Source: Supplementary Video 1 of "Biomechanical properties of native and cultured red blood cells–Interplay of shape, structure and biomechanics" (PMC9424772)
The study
The authors compare human native erythrocytes (nRBC), native reticulocytes and red blood cells cultured from CD34+ stem/progenitor cells, using several imaging and mechanical methods, including atomic force microscopy, digital holographic microscopy and optical tweezers.

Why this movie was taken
It is the example of the optical tweezers test on a single nRBC, from a fresh donor unit, in physiological solution at 37°C. The image is unstained, greyscale transmitted-light microscopy (100x, high-speed camera, recorded at 500 fps); there are no fluorescent markers. The cell starts on the coverslip with the 1,064 nm laser off. The protocol traps it at 40 mW about 20 µm above the glass, then sets 20 mW, then 80 mW, about 5 s per step for the first two, then turns the laser off. Imaging and trapping planes can be set separately. Single panel; printed text gives cell type, time and laser state. The clock runs from 0.0 to 46.7 s. No scale bar.

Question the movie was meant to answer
How does a native red blood cell respond in shape and position to the trap at different laser powers, and what does it do once released?

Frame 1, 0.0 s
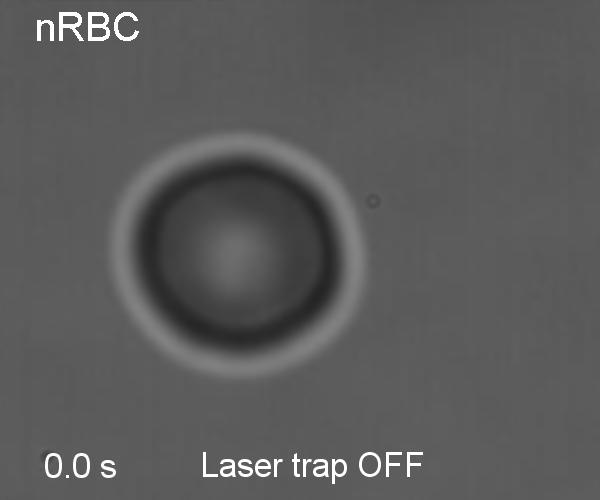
This is one mature human erythrocyte, a cell without nucleus or organelles: essentially a concentrated haemoglobin solution inside a lipid bilayer, which is tied through band 3–ankyrin and protein 4.1–actin junctions to an elastic spectrin network. Its membrane area exceeds what is needed to enclose its volume, so the cell can normally rest as a biconcave disc and bend or fold through narrow capillaries with little area stretch. The spectrin network resists shear and restores the shape, while the viscosity of the membrane and haemoglobin sets how fast it recovers. Haemoglobin also gives the cell a higher refractive index than the medium, which is what lets a focused laser pull on it. The experiment will use that pull to lift, hold and load the cell at different powers, then test whether it returns to its resting shape.

With the laser off, the cell is unloaded and lies flat on the glass, face-on to us. Its outline is nearly round and smooth, with no spicules or folds, and its centre differs in brightness from the surrounding annulus, as expected for a thin central dimple within a thicker rim. The broad edge rings are partly defocus, so dimple depth cannot be judged here.

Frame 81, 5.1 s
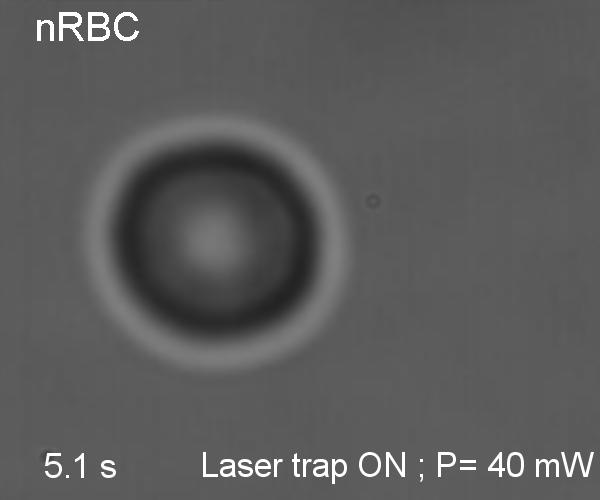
The erythrocyte stays a relaxed, face-on disc, and it is not firmly stuck to the glass. While the laser was still off, its centre wandered and then drifted by roughly a tenth of its diameter, with no lasting change in its nearly round outline. Without any motor of its own, it may be carried by thermal motion and weak flow. However, the short jitters run mostly along one direction and tend to accompany small focus changes, so stage or focus handling probably contributes. Slight shifts in edge curvature between moments would fit thermal bending of a soft, slack membrane, but they are too small here to count as deformation.

The edge rings broadened in one step between about 1.5 and 1.9 s, then stayed steady until the trap came on, so this reflects a changed focal position, not swelling or optical lifting. The 40 mW trap has only just been switched on, and the cell shows no tilt, fold or elongation yet. Any optical force on its haemoglobin-rich body has not visibly reoriented it, so this is still essentially the unloaded state.

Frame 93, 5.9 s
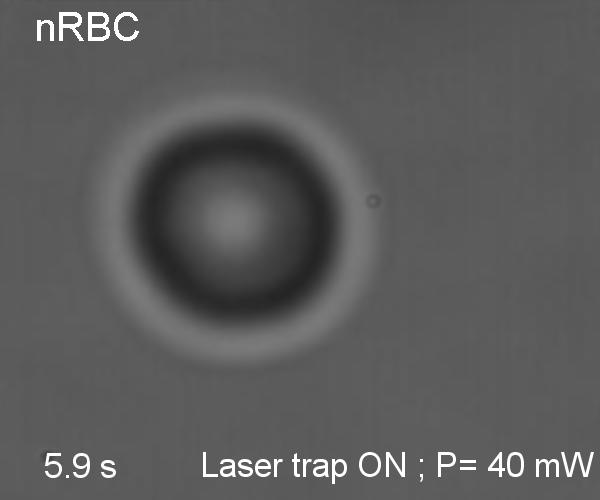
The erythrocyte shifts sideways but remains an unfolded, face-on disc, so 0.8 s at 40 mW has not produced visible capture. Its centre moves by a little over a tenth of its diameter, roughly as far as it drifted during the whole laser-off period. The motion is uneven: a quick step, a partial return, then a steadier advance in the same overall direction. The trap may be starting to draw in the haemoglobin-rich body, but flow, Brownian motion or the operator moving the stage to bring the cell to the beam could look the same.

The rim stays close to round, and its slight flattening comes and goes, so the spectrin-supported membrane shows no sustained deformation. A stably trapped disc would be expected to turn edge-on, aligning its long dimension with the beam, and that has not begun. The edge rings broaden further, which could mean a moving focal plane or early lifting, but not swelling.

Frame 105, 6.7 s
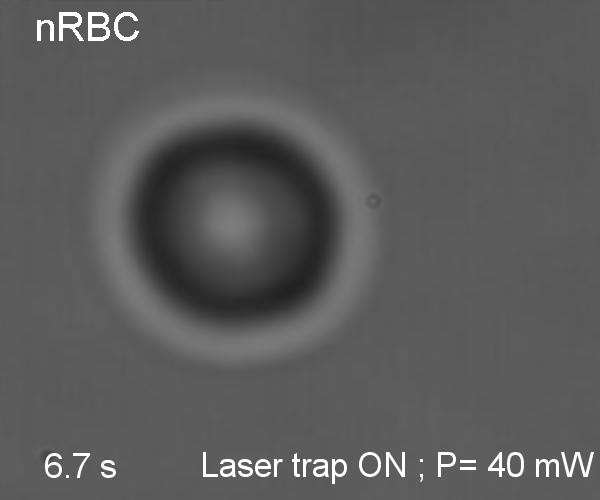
The erythrocyte is still not visibly captured. Over another 0.8 s at 40 mW it wanders by about a twentieth of its diameter and returns almost to where it began, remaining a face-on disc. This reversal weakens the idea that the previous sideways shift was the start of a steady pull toward the beam. The cell may be feeling a weak restoring force while the trap focus is still offset from it, but thermal motion or small flows near the glass could produce the same out-and-back path.

The rim looks slightly angular at the end, with faint flattening between blunt corners. Similar contours have come and gone before, so this fits passive bending of a slack membrane better than a laser-induced fold, although a slight tilt could also contribute. Optical torque has not turned the disc edge-on, and the spectrin network shows no sustained load.

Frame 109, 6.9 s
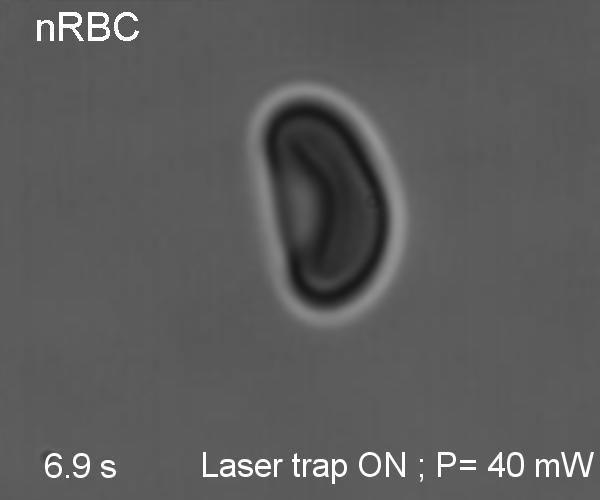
The erythrocyte is now caught. Within about 0.2 s it jumps sideways by roughly 0.4 of its diameter and turns from face-on to a steeply oblique, D-shaped profile. Its length is almost unchanged while its visible width roughly halves, so it is mainly tilting, not shrinking. Stage movement could explain the shift but not the turn.

Capture probably began at one side of the rim: at 6.8 s the leading edge flattened and darkened, then the whole cell followed. Gradient force is short-ranged, so it rises sharply once the thick, haemoglobin-rich rim reaches the focus. Standing the disc up places more high-index haemoglobin along the beam, which would supply the torque.

The curved inner line fits a dimple seen obliquely, but also a partial fold made possible by the slack membrane and spectrin network. The sharper outline suggests the cell rose into an imaging plane already set above the glass, making the earlier ring broadening more likely refocusing than lifting.

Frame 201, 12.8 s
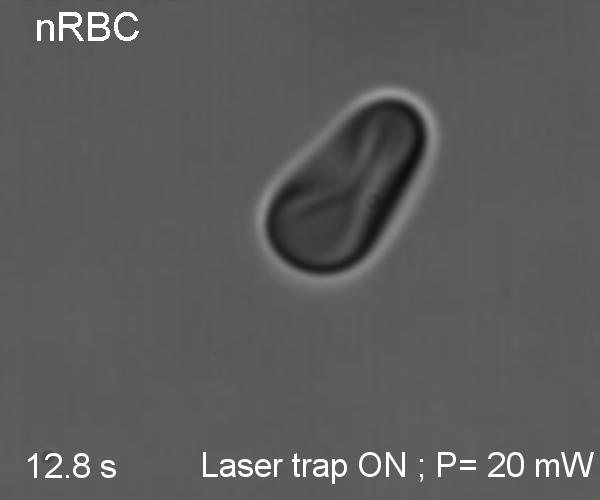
The trapped erythrocyte folds within about 0.8 s of capture, holds that shape at 40 mW, then partly loosens once the power is halved. From the D-shaped profile it first kinks at mid-length (7.0 s), then swings round by about 50° as one end narrows, and by 7.7 s it is pear-shaped with branching internal lines that look like membrane creases. A rigid disc seen edge-on would not produce these, so they strengthen the earlier suggestion of a partial fold. Native red cells in a similar single-beam trap buckle and fold within 0.5-1 s [PMC7998599], close to the pace here. The cell then keeps this shape until the power step at about 11.7 s, rocking by only a few degrees, which suggests that optical force is balanced by membrane bending and spectrin shear resistance.

At 11.8 s, already at 20 mW, the shape is almost unchanged. By 12.8 s the narrow end has broadened, the concave flank has straightened, the cell is a few per cent longer and the creases have rearranged. The weaker gradient force probably lets the elastic membrane skeleton open the fold a little, although rotation about the long axis could contribute. The cell stays in place and does not return to a face-on disc, so 20 mW still holds it.

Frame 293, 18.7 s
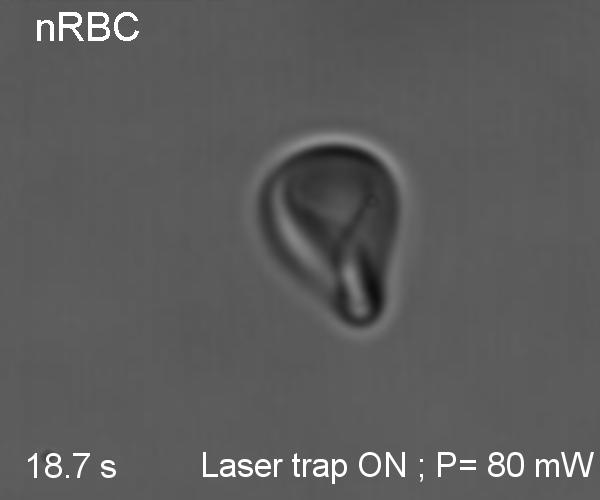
At 20 mW the erythrocyte holds a new balanced shape, then at 80 mW it is refolded within about 0.3 s. Between 12.8 and 15.9 s it turns by roughly 30° in the image plane, stalls, and swings back a few degrees by 16.9 s, while its elongated outline and creases stay largely intact. This is mostly whole-body rotation about the beam: the fold opens little further, so membrane elasticity and optical force are probably again in balance. Modelling of a biconcave cell in a single beam finds no aligning torque about the beam direction [PMC9867239], so thermal rotation or weak flow could drive the turn, although a folded cell may feel some torque.

The power steps to 80 mW at 16.9 s. By 17.0 s crossing creases appear, and by 17.2 s the cell has become a compact, three-cornered form, over a tenth shorter and distinctly wider. The fourfold stronger gradient force is probably drawing haemoglobin-rich regions toward the focus and gathering slack membrane into folds, with the spectrin network shearing to accommodate them. The cell also shifts by about a seventh of its resting diameter, then turns quickly between 17.8 and 18.0 s into a teardrop with a broad lobe and a narrow, creased tip, which is still swinging at 18.7 s. This tumbling changes the view too, so the cell has not yet settled.

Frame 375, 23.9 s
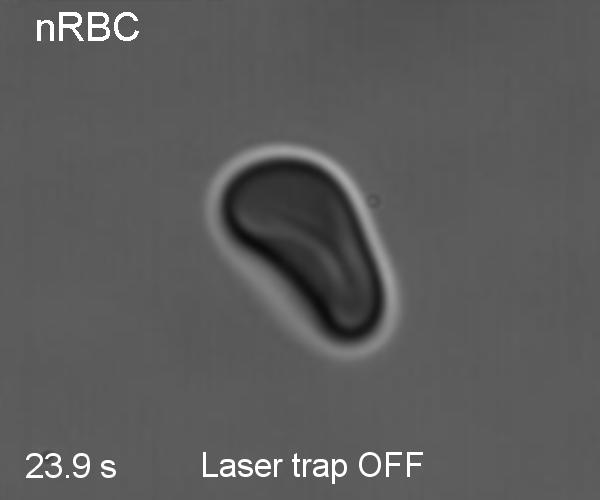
The erythrocyte reaches a tightly folded balance at 80 mW, then unfolds from about 21.6 s, some 1.6 s before the laser-off label appears at about 23.2 s. From about 19 to 21.4 s it barely moves, and its three creases keep meeting above a narrow tip. Gradient force is therefore probably matched by membrane bending and spectrin shear resistance.

By 21.8 s the crease junction is dissolving, and by 22.8-23.0 s one curved crease dominates a smoother, bean-shaped body. The long axis grows steadily from under nine-tenths of the resting diameter to about 0.95 at 23.0 s. The body moves off its held position by roughly a tenth of a diameter, and its jitter about doubles, to the level of the free cell afterwards. Nothing abrupt happens at the label itself. The cell was therefore probably no longer confined before the label changed: it may have slipped from the focus, or the label may lag the real switch-off. Refocusing sharpens the edges at the same time but could not reshape the outline.

At 23.9 s, with the laser off, the cell is slimmer with a broader tip, and its length is within a few per cent of the resting diameter, but it is not yet face-on. Red cells elsewhere recover in hundreds of milliseconds after a 5 s squeeze, with time constants up to about 3 s for holds up to two minutes [PMC5324053], so this pace is plausible for elastic unfolding, although turning also changes the view.

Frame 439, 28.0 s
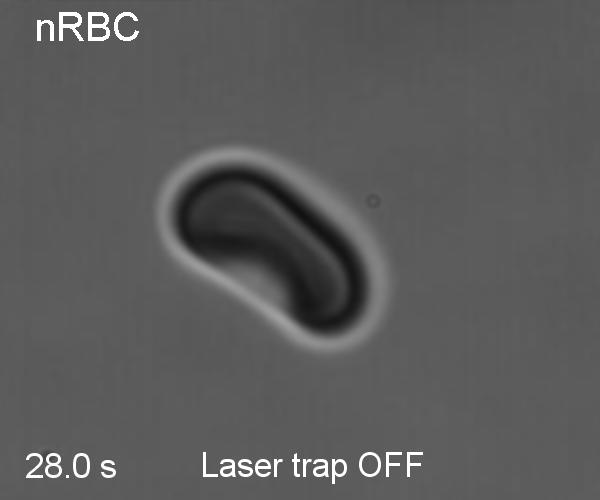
The released erythrocyte completes the last of its lengthening and turns to show what looks like its biconcave form from the side. Through 25.3 s its outline hardly changes. Its long axis then creeps up by a few per cent and levels off near the resting diameter from about 26 s. This may be the end of elastic unfolding, although the change is close to what refocusing alone can produce. Native red cells released after a longer hold in a similar trap took about 5-7 s to regain a disc [PMC7998599], so slow recovery over these seconds cannot be dismissed.

The cell drifts by roughly a sixth of its length and rotates by about 15° in the image plane, a pace that suits thermal tumbling or weak flow acting on a cell no longer held by the beam. Its narrow tip broadens until the two ends nearly match, and the inner crease gives way to a smooth curve. Between 27.4 and 28.0 s a pale hollow opens along one flank, closed by a thin outline. This looks like a dimple seen obliquely, with little haemoglobin in the light path, between thick parts of the rim. Rolling explains its appearance well, but a cup-like bend could still look similar. The cell is probably sinking too, but its broader edge rings could also come from refocusing, and it has not yet turned face-on.

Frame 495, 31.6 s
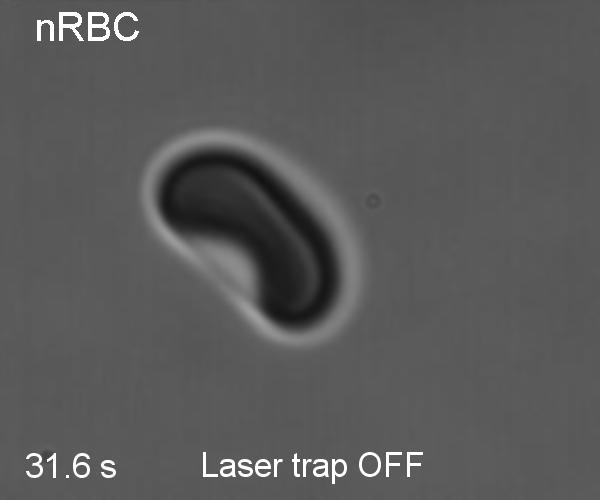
The released erythrocyte keeps rocking side-on without a further shape step, which fits a mostly relaxed disc turning slowly in the fluid rather than one still recoiling. It drifts by about a tenth of its length, swings not quite 10° one way by about 30.7 s, then swings back by roughly 16° in under a second, passing its starting angle by 31.6 s. Its length and width stay constant throughout. Such reversals suit thermal motion or weak flow, not a steady elastic recovery.

Around 29.7-30.5 s a shallow waist appears on the convex flank, opposite the pale hollow. Dimples on both faces would give this, supporting the biconcave reading, though transient bending of the slack membrane is also possible. The waist then fades and the hollow ends larger, spanned by a thin outline, so a mild cup-like bend remains possible.

The cell has not lain down face-on. A red cell is denser than saline and should sink slowly after release some 20 µm up, so it may still be settling, but height cannot be read here.

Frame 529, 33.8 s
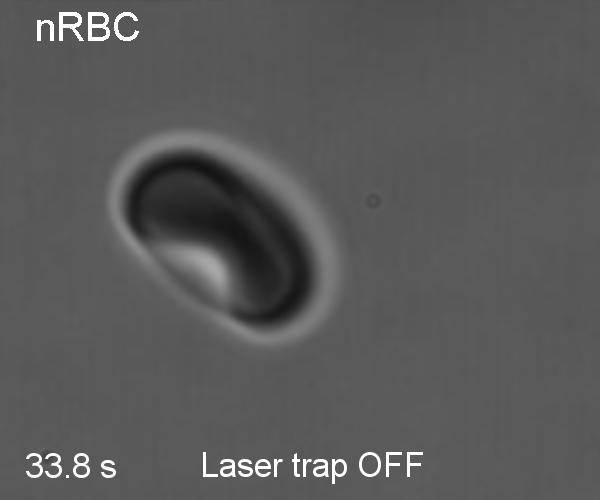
The released erythrocyte rolls about its long axis, starting to turn one face toward us, then partly rolls back. Until 32.3 s it stays side-on, and the shallow waist returns on its convex flank opposite the pale hollow, again fitting dimples on both faces. From 32.5 s the visible body widens while its length stays constant, by about a tenth at 33.3 s and a fifth at 33.4-33.5 s. By 33.4 s a darker band closes the outer side of the hollow, so the pale area lies inside a nearly continuous rim: probably a thin, haemoglobin-poor dimple surrounded by thicker haemoglobin. This weakens the residual-fold reading, although a cup-shaped cell tilted the same way could look similar.

By 33.8 s the near rim has thinned again, about half of the widening is lost, and the cell has drifted by about a seventh of its length. The reversal suits thermal rocking or weak flow better than elastic recoil, which would not be expected to reverse. Contact with the glass could also tip the cell, but the softer edges may be refocusing, so landing cannot be inferred.

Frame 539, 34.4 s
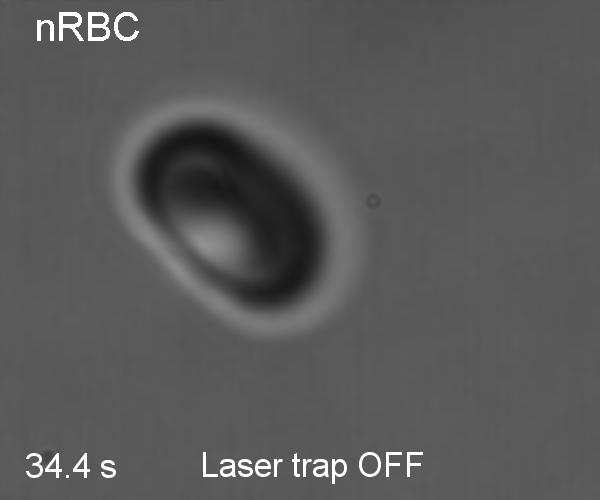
The released erythrocyte rolls its face toward us again, reversing the backward rock that ended at 33.8 s. It changes little until 34.0 s. By 34.3 s a dark near rim closes around the pale hollow, which becomes rounder and moves inward, and by 34.4 s that rim is thicker. This is what a haemoglobin-poor dimple ringed by a thick rim should look like as a tilted disc turns. The body looks only modestly wider and the far side is still the broader, so the disc remains oblique. The return of an enclosed pale centre strengthens the biconcave reading, though a shallow cup is not excluded.

The cell also drifts by about a tenth of its length. Sedimentation, weak flow or thermal motion could drive the roll, and first contact with the glass could tip the disc toward lying flat. The broader, softer edges show a change in focal position, by sinking or refocusing, and may exaggerate the widening, so landing remains unproven.

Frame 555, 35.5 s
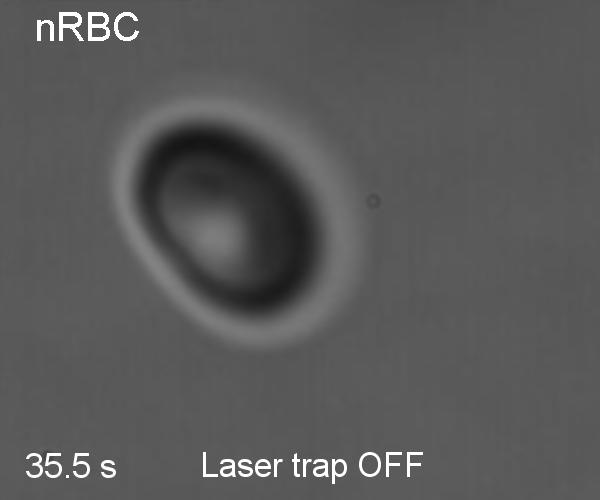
The released erythrocyte keeps rolling its face toward us, and this time it does not rock back. Most of the turn comes in a quick step between 34.6 and 34.8 s. The flat near flank bows outward, the dark rim becomes more even around the cell, and the pale dimple moves inward. The cell then nearly pauses until 35.3 s and opens a little further by 35.5 s. Its outline goes from about 1.6 times to 1.4 times as long as wide, with little change in length, as expected for a tilting disc. The dimple is still off-centre and the far rim broader, so the disc remains oblique.

More than ten seconds after release, this is reorientation rather than spectrin-driven recoil. A cell sinking from about 20 µm could plausibly be nearing the glass by now, where contact on one edge would tip it flat. Thermal motion or flow remains possible, and the simultaneous softening of the edges could exaggerate the rounding.

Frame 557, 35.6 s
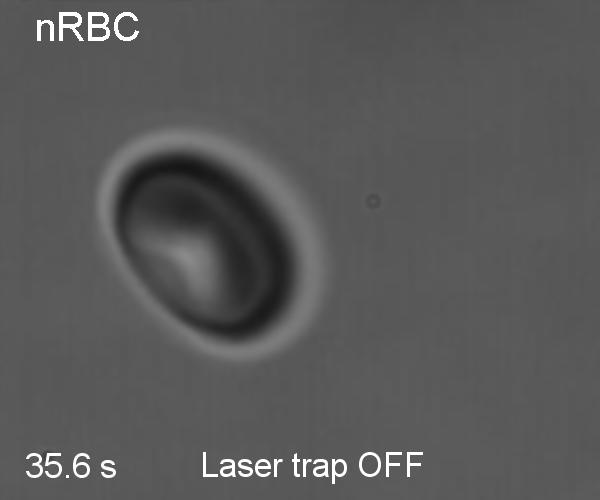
The released erythrocyte remains a tilted, unloaded cell, and this sudden change is mainly a clearer, displaced view of it rather than a new mechanical response. In about 0.1 s it shifts by roughly a sixth of its length while its edges sharpen. Thermal motion should carry a cell this size only a small fraction of a micrometre in that time, so a refocus or stage adjustment is likelier, although a brief flow pulse is possible.

In sharper focus, its outline is slightly narrower and its near rim thinner, so some of the rounding at 35.5 s was defocus; a small backward roll could contribute. The pale centre now appears as a bent, two-armed region beneath a thicker far rim. This fits a haemoglobin-poor dimple seen obliquely, but its angular form keeps a cup-like bend of the slack membrane possible. Without a clear landing or a face-on turn, the cell's full return to its resting disc remains unproven.

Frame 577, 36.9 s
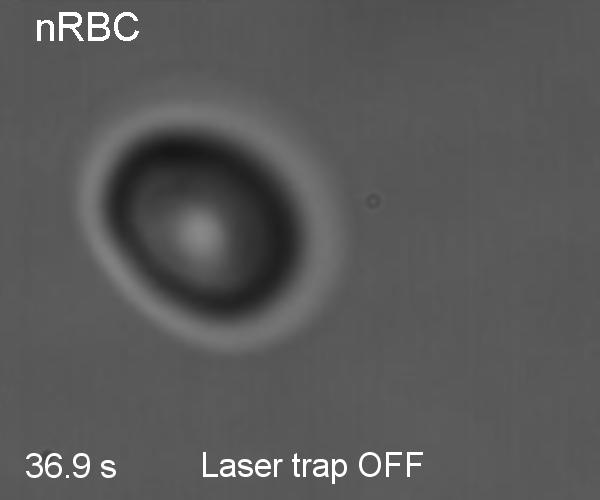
The released erythrocyte rolls most of the way toward face-on, its clearest approach yet to the disc seen before trapping. Until about 35.9 s it stays oblique, with the bent pale region off-centre. Most of the turn comes between about 36.0 and 36.4 s: the thin near rim thickens, and the pale arms merge and move inward. From then to 36.9 s the outline hardly changes. The cell widens by about a sixth with little change in length, going from roughly 1.45 to 1.25 times as long as wide, as expected for a tilting disc. Most of the widening happens before the edges soften, and defocus should broaden both axes, so it cannot explain the rounding.

The round, central pale area within a nearly even, haemoglobin-rich rim supports a recovered dimple and weakens the cup-like reading, although blur could hide a shallow bend. One flank remains flatter, so some tilt or distortion persists. Sedimentation and contact with the glass could be laying the cell down, but thermal rolling or weak flow remains possible, since its height is unknown.

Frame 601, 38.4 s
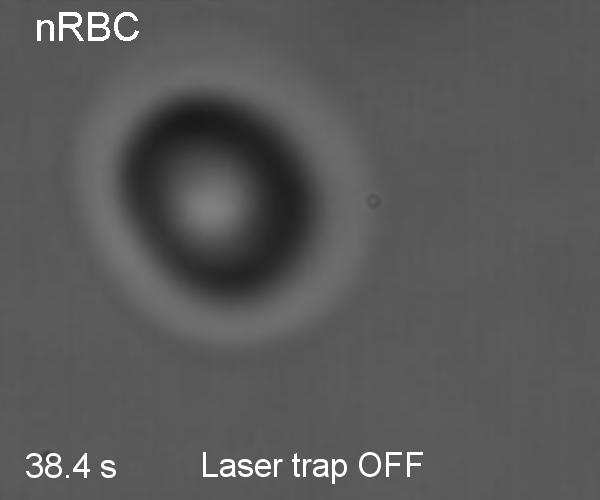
The released erythrocyte keeps rounding slowly toward face-on but does not finish lying flat. Its outline goes from about 1.25 to 1.2 times as long as wide while its long axis swings by about 10-15° in the image plane. Blur accounts for part of the widening, but the long axis does not grow in the same proportion, so a little further tilting is likely. The cell also jitters back and forth, then drifts by about a seventh of its length overall, mostly after 38.1 s. It is probably still free of firm attachment. However, its jitter is about twice that of the free cell seen side-on and tends to go with focus changes, so stage or focus handling probably adds to thermal motion or weak flow.

At 37.4 s, in briefly sharper focus, the pale centre is angular and off-centre, with a faint darker patch beside it. A tilted dimple or slight residual bend would give this. The rounder, more central pale area at 38.4 s comes with softening edges, so it is weaker evidence for a symmetric, recovered dimple. That second-long softening could come from a slowly sinking cell, but refocusing would look alike, so landing remains unproven.

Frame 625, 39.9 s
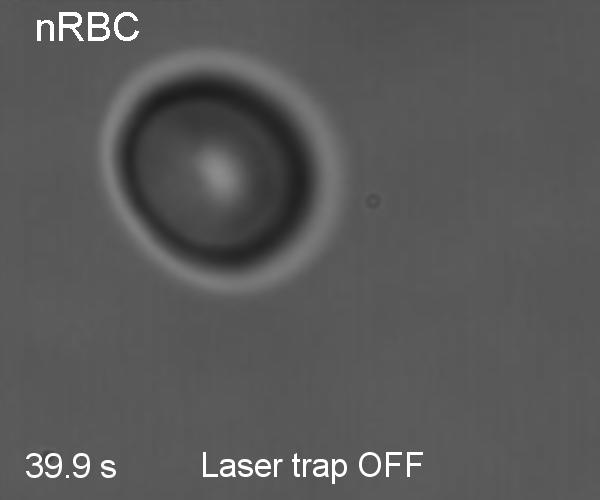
The released erythrocyte becomes slightly rounder and now looks much more like the disc seen before trapping. Between about 39.2 and 39.9 s its outline goes from nearly 1.2 to a little over 1.1 times as long as wide. The step is small, and the edges sharpen at the same time, so blur cannot be inflating the width; a last part of the tilt is the likelier cause. The sharper view also shows a smooth, even rim and one compact pale centre, without the earlier bent arms or any crease. This favours a recovered dimple over a residual bend, but the focus is still imperfect and a fine bend could be blurred into one spot. The centre stays slightly off-axis and one flank a little flatter, so a small tilt or mild asymmetry persists.

The steady re-sharpening weakens the earlier suggestion that softening edges meant sinking, since a dense red cell should not rise unaided; refocusing probably contributes. The cell drifts by about an eighth of its length, mostly before 39.4 s, then slows. Contact with the glass could slow the drift and flatten the cell, but landing is still unproven.

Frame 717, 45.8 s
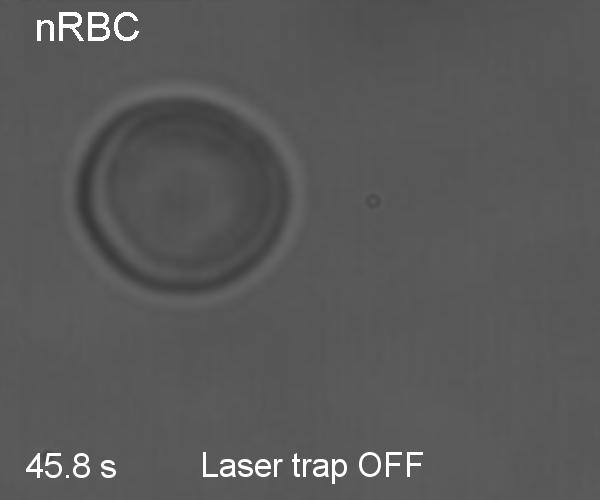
The released erythrocyte has already done most of its turning and now settles as a nearly face-on disc, close to its pre-trap form. Its outline goes from a little over 1.1 to about 1.1 times as long as wide, against less than 1.1 before trapping, and stays smooth, without folds or spicules. After loading at 80 mW, the membrane and spectrin network therefore show no lasting gross deformation.

Recovery of the dimple is less certain. From about 40.2 s, and in good focus until 42.9 s, the pale centre is a bent, off-axis band. Tilt or a shallow cup could cause it. By 43.8 s it is gone and faint rings dominate, but contrast drops at once around 43 s as the cell crosses focus. One side of the rim changes first, suggesting slight tilt.

The cell jumps by about a sixth of its diameter during this crossing, drifts on to 44.8 s, then partly returns. Abrupt shifts of up to about a tenth of a diameter, forward and back, also occur near 41.7-41.9 s. These jumps are several times the jitter of the free cell seen side-on, and many go with focus changes, so stage or focus handling fits better than thermal motion. Sinking toward the glass is plausible, but firm landing remains unproven.

